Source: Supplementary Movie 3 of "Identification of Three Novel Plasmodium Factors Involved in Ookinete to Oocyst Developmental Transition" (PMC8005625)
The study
The authors disrupt three genes (PIMMS01, PIMMS57, PIMMS22) one at a time in the rodent malaria parasite Plasmodium berghei and test each mutant at successive steps of development in the mosquito. The ookinete is the crescent-shaped stage that crosses the mosquito midgut wall before becoming an oocyst.

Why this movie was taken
It is part of a motility assay on the mutants and the parental line c507. Here the parasites are Δc01, with PIMMS01 partly deleted in c507. Ookinetes from a 24 h in vitro culture were set in Matrigel on a slide. One greyscale panel, apparently transmitted light; no colour marker is shown. The paper does not identify the round objects. Timing is unclear: the methods say one frame every 5 s for 10 min, the legend 20 frames per second for 2 min; the file has 120 frames. No clock or scale bar.

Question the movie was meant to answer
Do Δc01 ookinetes move in Matrigel, and if so, in what manner and how fast?

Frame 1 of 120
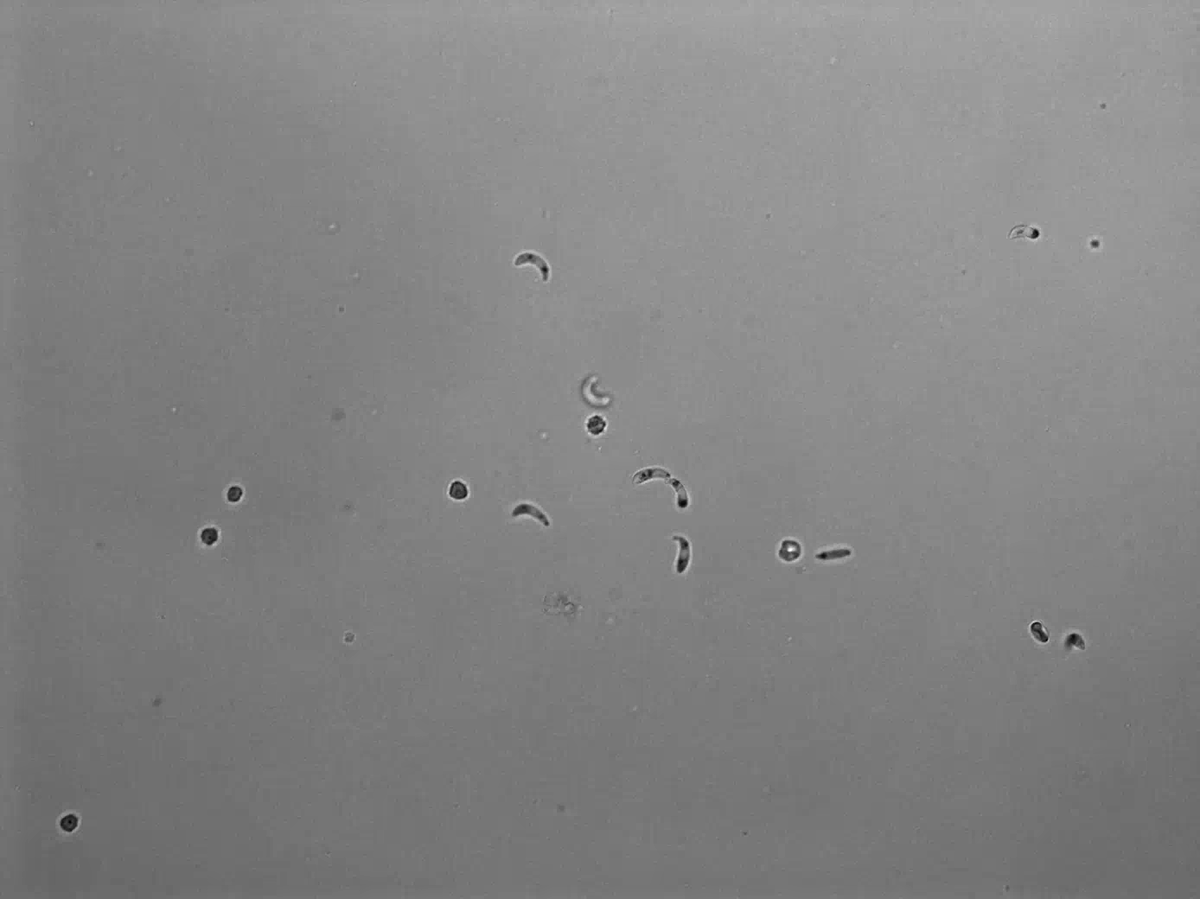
These Δc01 *Plasmodium berghei* ookinetes have already completed the change from round zygote to elongated, polarised cell, so losing part of PIMMS01 has not blocked shaping in the cells seen here. Most of the nine elongated parasites are curved and tapered, and two lie end to end. Dark grains inside several are probably haemozoin, inherited from the female gametocyte.

From other work, an ookinete has no cilia or flagella and glides instead. Its apical micronemes secrete adhesins such as CTRP, which grip the surroundings, and myosin A, anchored in the inner membrane complex, drives actin and the attached adhesins rearward, pushing the cell forward. Subpellicular microtubules hold the curved shape, and in Matrigel wild-type cells typically follow a left-handed helical path (PMC4286792). In the mosquito, this motility carries the parasite through the midgut wall.

Matrigel offers a three-dimensional substrate, so the assay asks whether the mutant's motor and adhesion machinery still works. The cells sit at different depths and orientations: one crescent is out of focus, and another looks almost straight, probably a crescent seen edge-on. The round bodies could be red blood cells (one looks crenated) or unconverted parasites, and may serve as stationary references. One frame cannot show whether any cell is gliding.

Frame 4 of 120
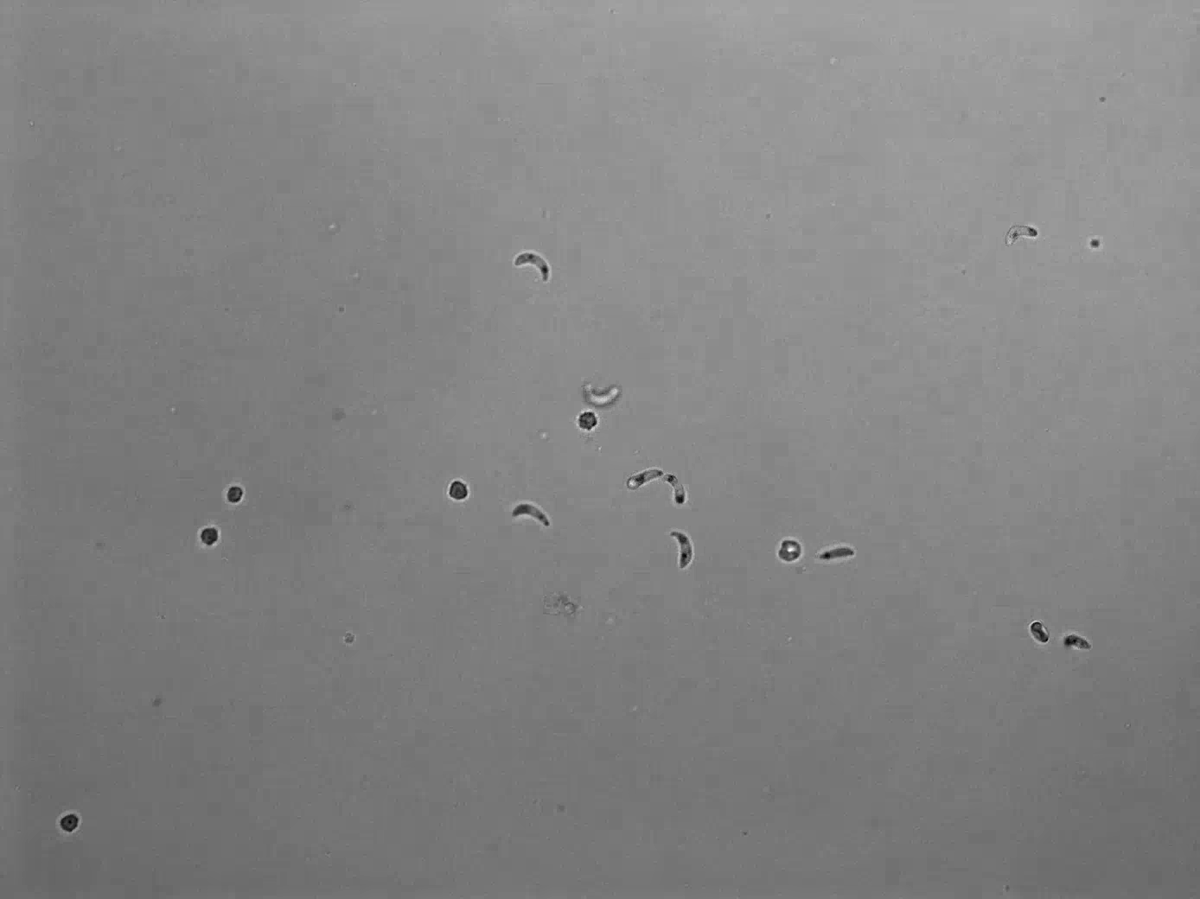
Several Δc01 ookinetes are gliding, so disrupting PIMMS01 has not abolished motility. The crescent below the end-to-end pair advances along its long axis by roughly a tenth or more of a body length, and the pair shifts along its shared arc, while most round bodies stay put, which argues against stage drift or flow.

The motion also includes turning. The out-of-focus crescent swings its open side around, and the foreshortened cell at the far right comes to show more of its length. Turning and tilting with little net travel are what the start of a corkscrew path would look like, probably because the motor pulls adhesins along a slanted track around the curved body. Three frame steps are too few to show a full helical turn.

Two ookinetes, the uppermost central crescent and the one left of the pair, stay still, so activity differs between cells. The crenated body is not a fixed reference after all: it shifts beside the turning crescent, probably pushed or dragged by it.

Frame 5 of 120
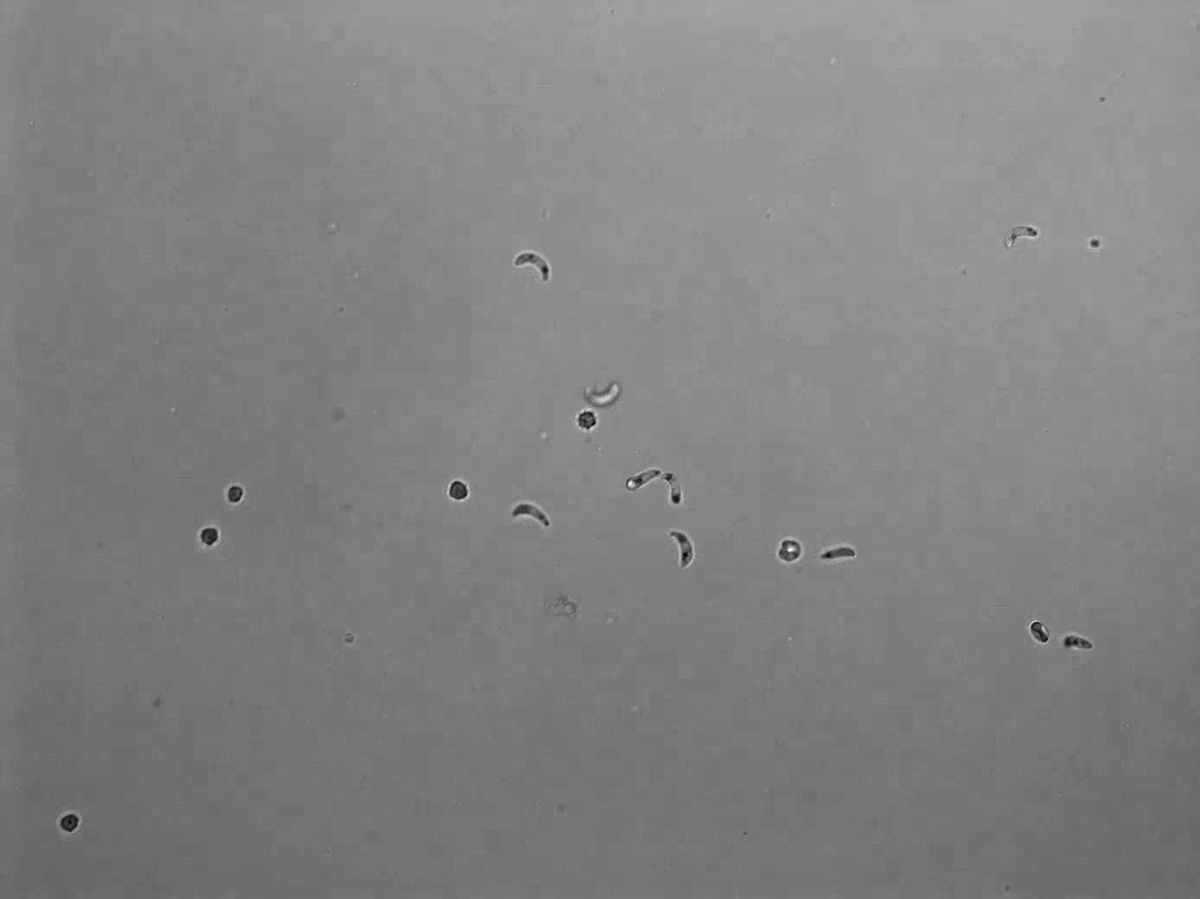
The Δc01 ookinetes keep gliding and turning, but in this single step most displacements are only a small fraction of a body length. The clearest change is in the pair: the lower parasite swings its free end inward while the end near its partner stays almost in place. That suggests its grip on the Matrigel, or on the neighbour, is uneven along its length, so motor force pivots the cell rather than carrying it forward, though body flexing or rolling could look the same.

The out-of-focus crescent continues its turn, and the far-right cell shows still more of its length, supporting continued reorientation in depth. The nearly straight cell edges away from the round body beside it, along its own long axis. The crescent below the pair barely advances, so its gliding may be intermittent. The uppermost central crescent and the one left of the pair remain still. One step is too short for a reliable speed or proof of a helical path.

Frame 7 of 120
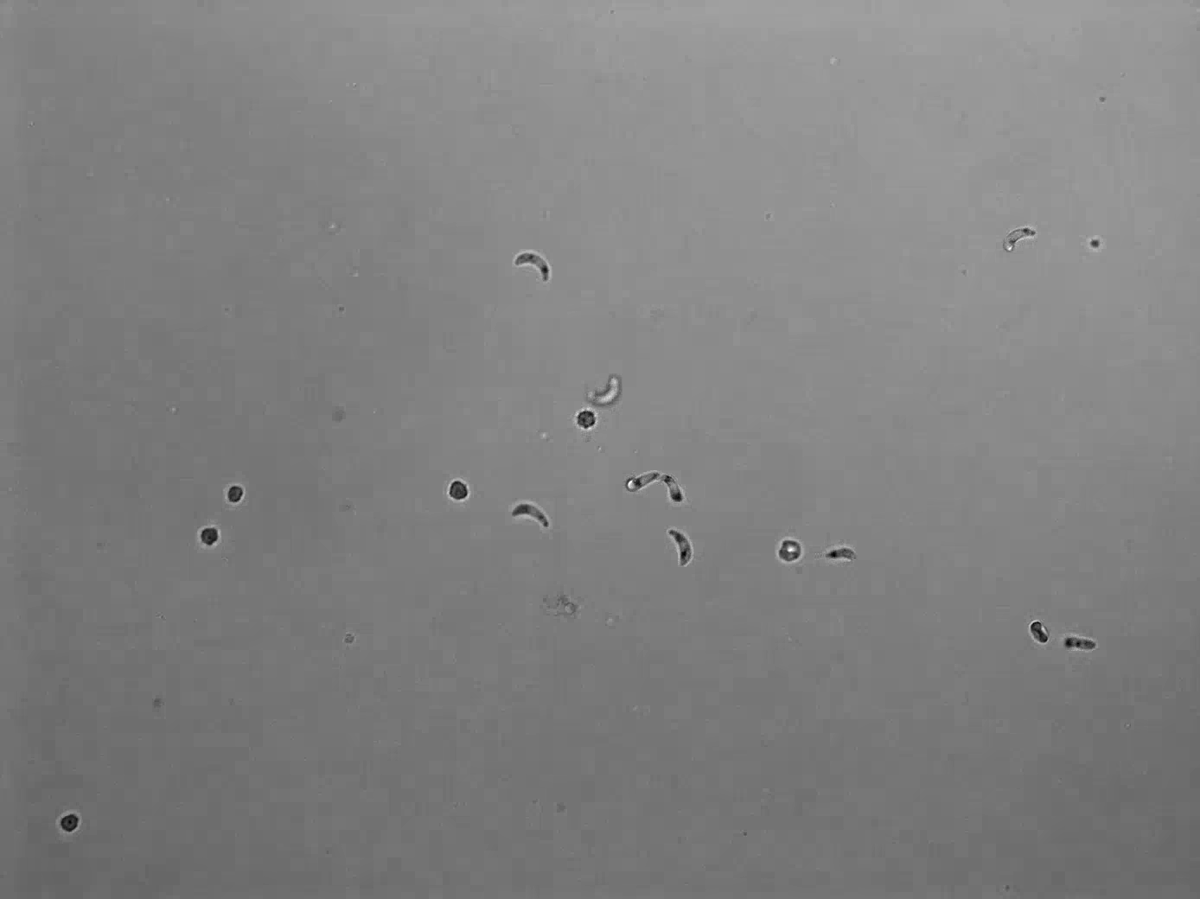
The active Δc01 ookinetes are now rolling about their long axes as well as turning, which is the rotation a corkscrew path requires. The nearly straight cell beside the round body becomes shorter and more bent, as expected if a rigid crescent seen edge-on rolls or tilts out of plane; active bending is less likely but not excluded. The far-right cell lengthens and levels out, while the out-of-focus crescent keeps swinging its open side around.

Forward travel remains small. The crescent below the pair creeps on along its axis, and the upper-right crescent slides a short way along its own length while its arch flattens, so translation and rotation are probably coupled there.

The lower cell of the pair swings its free end back outward, so its earlier inward swing was not the start of a steady pivot; rocking or rolling around a gripped end fits better. The uppermost central crescent and the one left of the pair remain still.

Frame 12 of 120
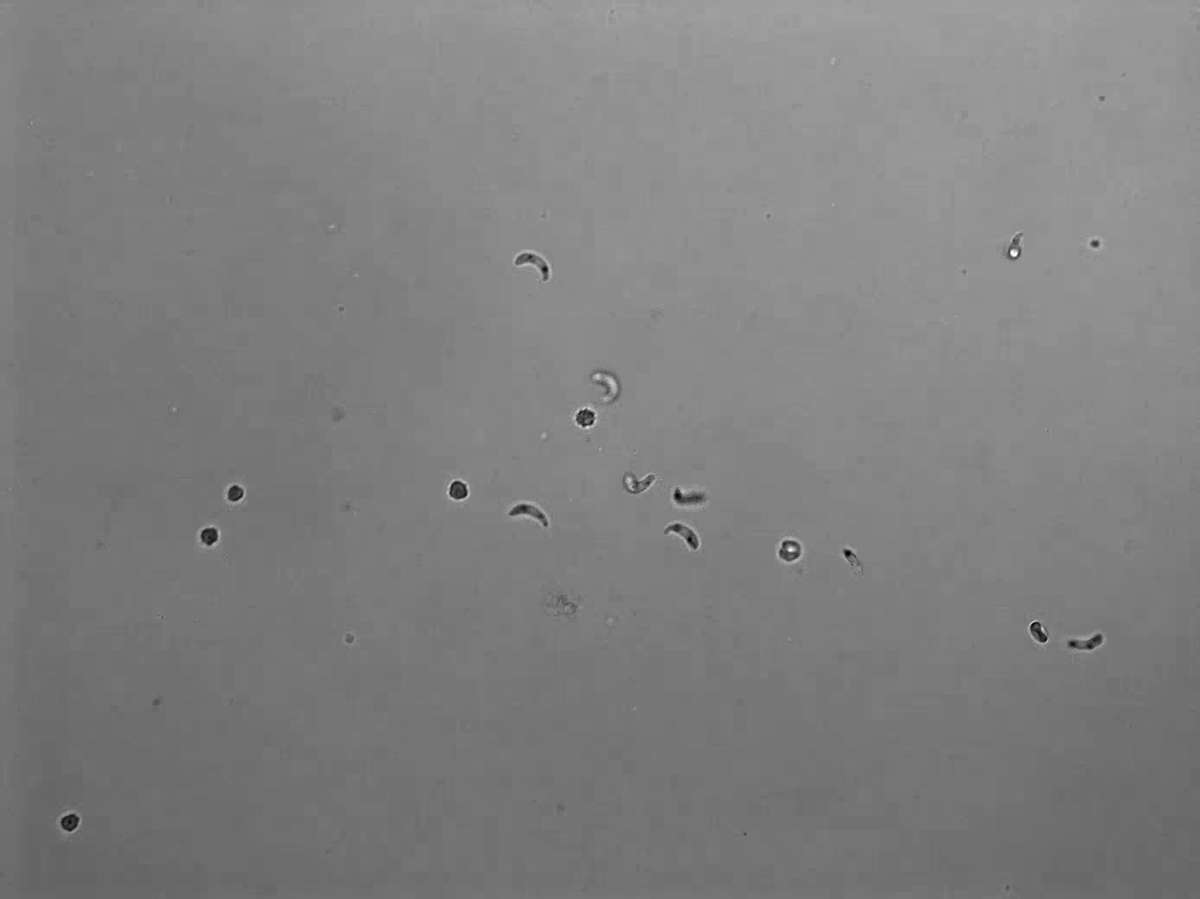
The Δc01 ookinetes are now combining forward gliding with rolling, and the end-to-end pair has come apart, so those two cells were not firmly joined. The lower partner rolls as it swings round: its concave side, which faced the crescent below, turns to face away, and one end then blurs as it moves out of focus. A stiff crescent following part of a corkscrew would do this. The far-right cell likewise goes from nearly straight to clearly curved, which favours rolling over active bending.

The other partner and the upper-right crescent foreshorten, each with one end bright, probably because they are tipping toward the optical axis. The crescent below advances slightly at its upper end while its rear swings round. The cell beside the round body moves farther off as it turns. The out-of-focus crescent keeps turning in the same sense almost in place, so turning does not guarantee net travel.

The uppermost central crescent remains still; the one left of the former pair extends very slightly, perhaps starting to roll.

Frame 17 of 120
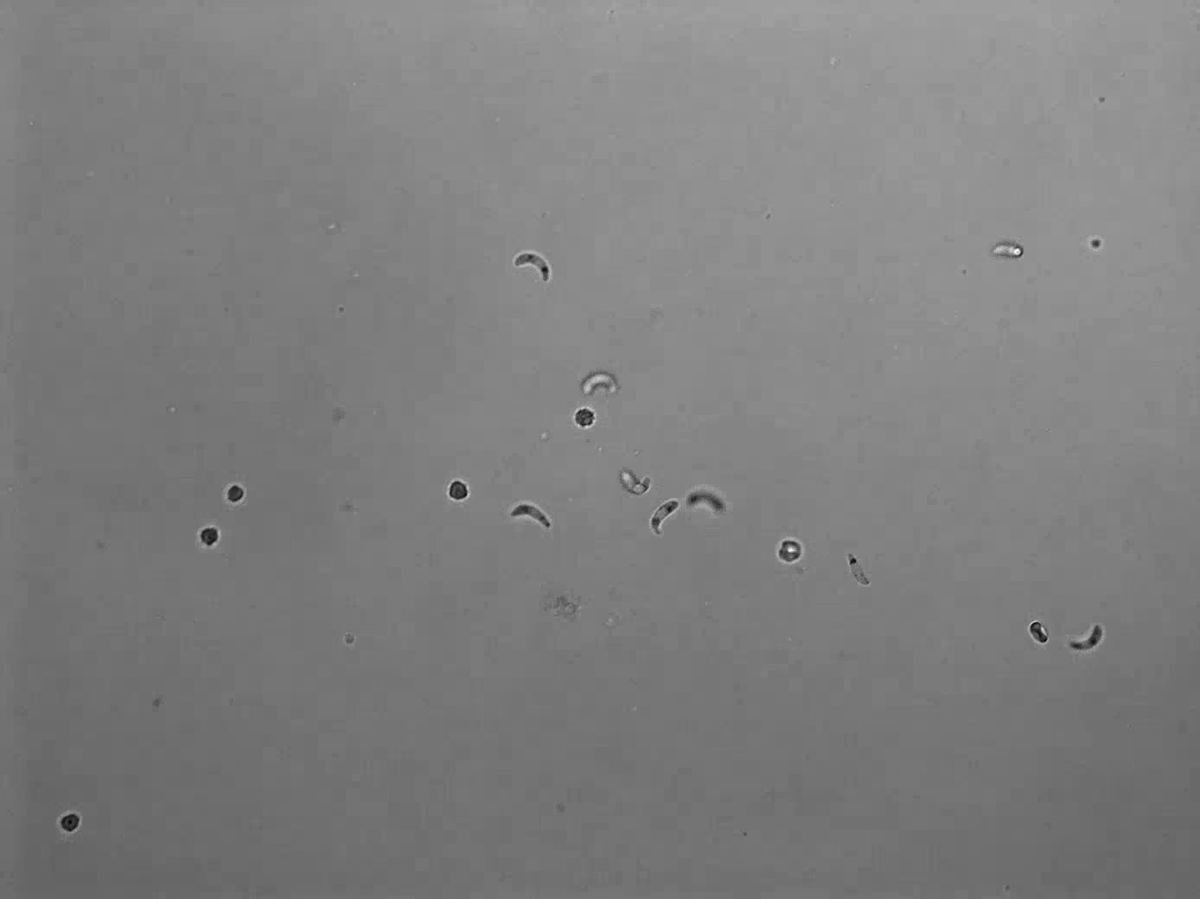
Two Δc01 ookinetes now pass through an end-on view, a step that a corkscrew path should contain. In the upper-right cell the part pointing along the line of sight shows as a bright spot. It starts at the left end with the body trailing to the right; midway, body is visible on both sides of it; by the end the whole cell lies to the left, with the spot at the opposite end. The former pair's upper partner makes the same passage through a V shape. A stiff crescent gliding along its own arc in a steeply tilted plane would do this, although rocking about its middle could look similar.

The crescent that lay below the former pair bursts into motion, but it pivots instead of gliding along its curve. Its left end moves only about 0.2 body lengths, while the other end sweeps by more than a body length through about a quarter circle, counterclockwise in view. One end is probably gripped while the motor, or rotation in depth, swings the rest. The burst after slow creep suggests that adhesion or motor activity is intermittent.

The former pair's lower partner moves aside as its concave side comes to face downward again, consistent with either a full roll or a rock back. The out-of-focus crescent keeps turning, the cell left of the former pair creeps only slightly, and the uppermost central one remains still.

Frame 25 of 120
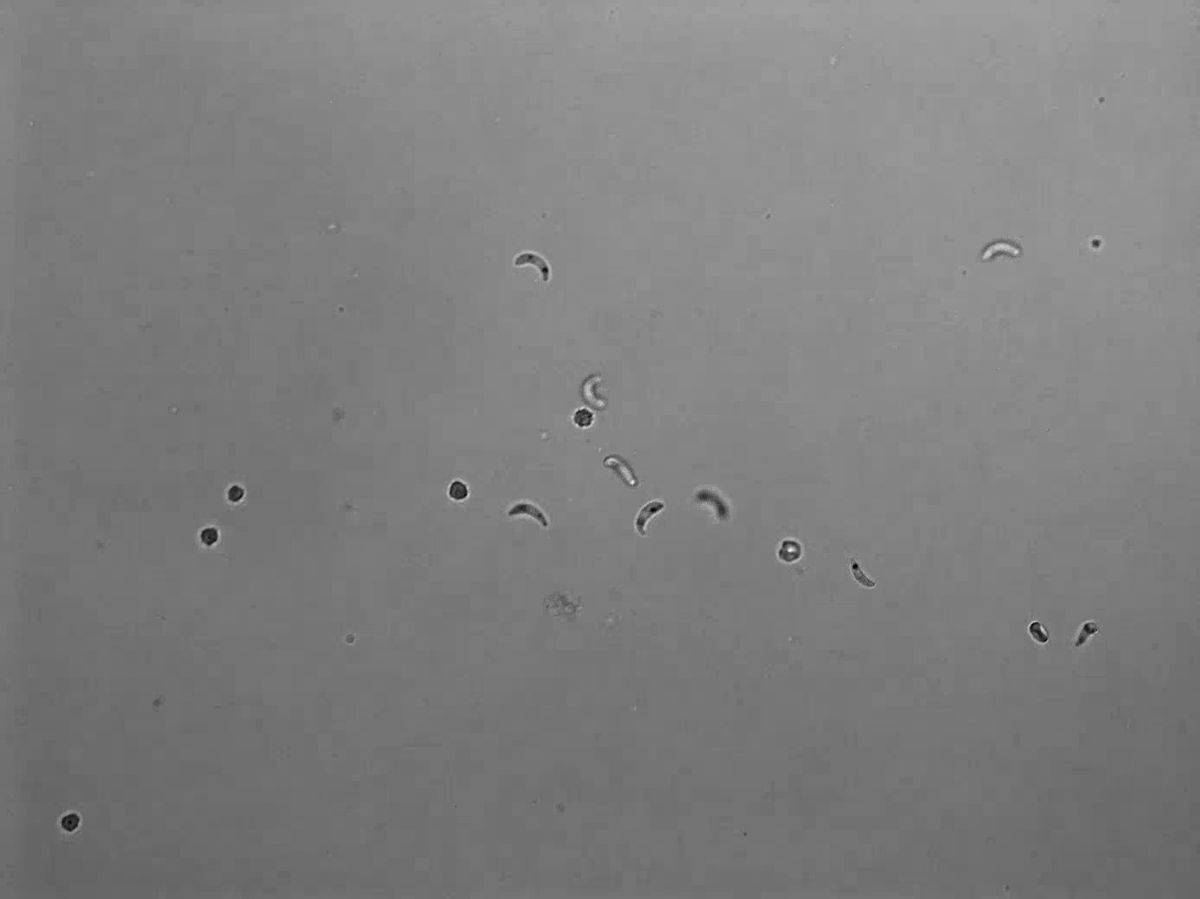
The Δc01 ookinetes keep cycling through tilt, roll and forward glide. The upper-right cell levels out, its bright, steeply tilted end giving way to a full arch as its far end extends outward, while the far-right cell foreshortens from an open crescent. These opposite changes fit stiff crescents rotating in depth better than active bending.

The former pair's upper partner untips into a nearly straight rod early on, then advances by about 0.4 body lengths, and its leading end hooks as its curvature comes into view. The crescent below it is carried leftward by a similar amount, but both of its ends shift together and its long axis stays steeply oblique to the travel. That is sideways displacement, as when a crescent rolls around the axis of a helix, and not a simple glide along its length. Assuming a 10 µm cell and 5 s per frame, both shifts project to roughly 5 to 6 µm/min, which remains provisional because timing is unclear.

The out-of-focus crescent turns nearly another quarter circle counterclockwise beside the crenated body, but the blurred former lower partner turns clockwise. Cells viewed from opposite sides could show this even with one corkscrew handedness. The uppermost central cell remains still, and the one left of the former pair barely creeps.

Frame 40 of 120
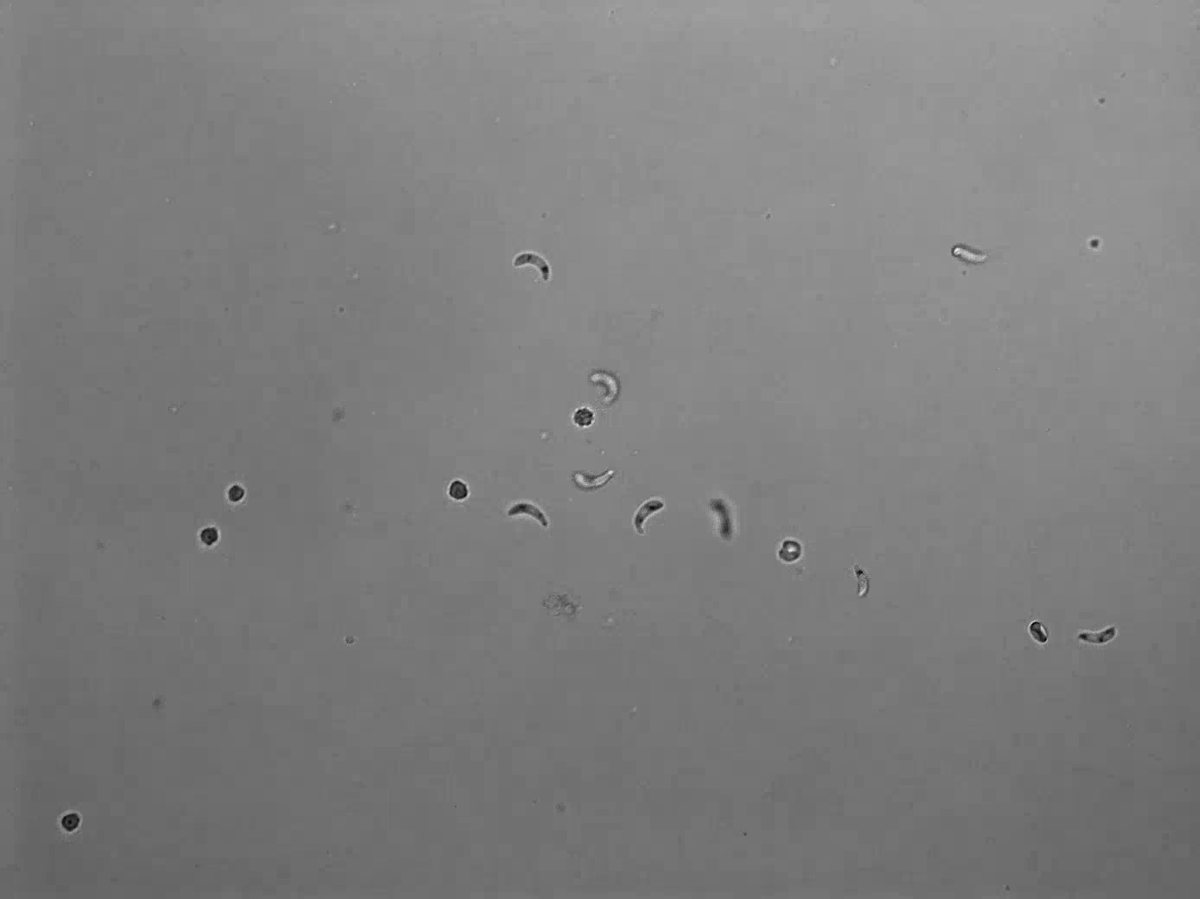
Two Δc01 ookinetes now couple forward travel to about half a roll, the clearest sign yet of corkscrew gliding. The upper-right cell and the former pair's upper partner each pass from concave-down through nearly straight to concave-up while moving left by about 0.7 to 0.8 body lengths. A stiff crescent rolling as it is driven forward would do this. The upper-right cell then foreshortens with its leading end bright, so it is probably tipping in depth.

At 5 s per frame and 10 µm per cell, both again project to about 6 µm/min, within the range known for wild-type ookinetes.

The out-of-focus crescent turns more than half a circle counterclockwise, its body following its own arc. My earlier "turning in place" is better read as gliding around a tight circle, perhaps along a surface. The far-right cell opens into a full crescent as it reorients.

The crescent below the former upper partner has nearly stopped, supporting intermittent gliding. The uppermost central cell and the one left of the former pair stay still.

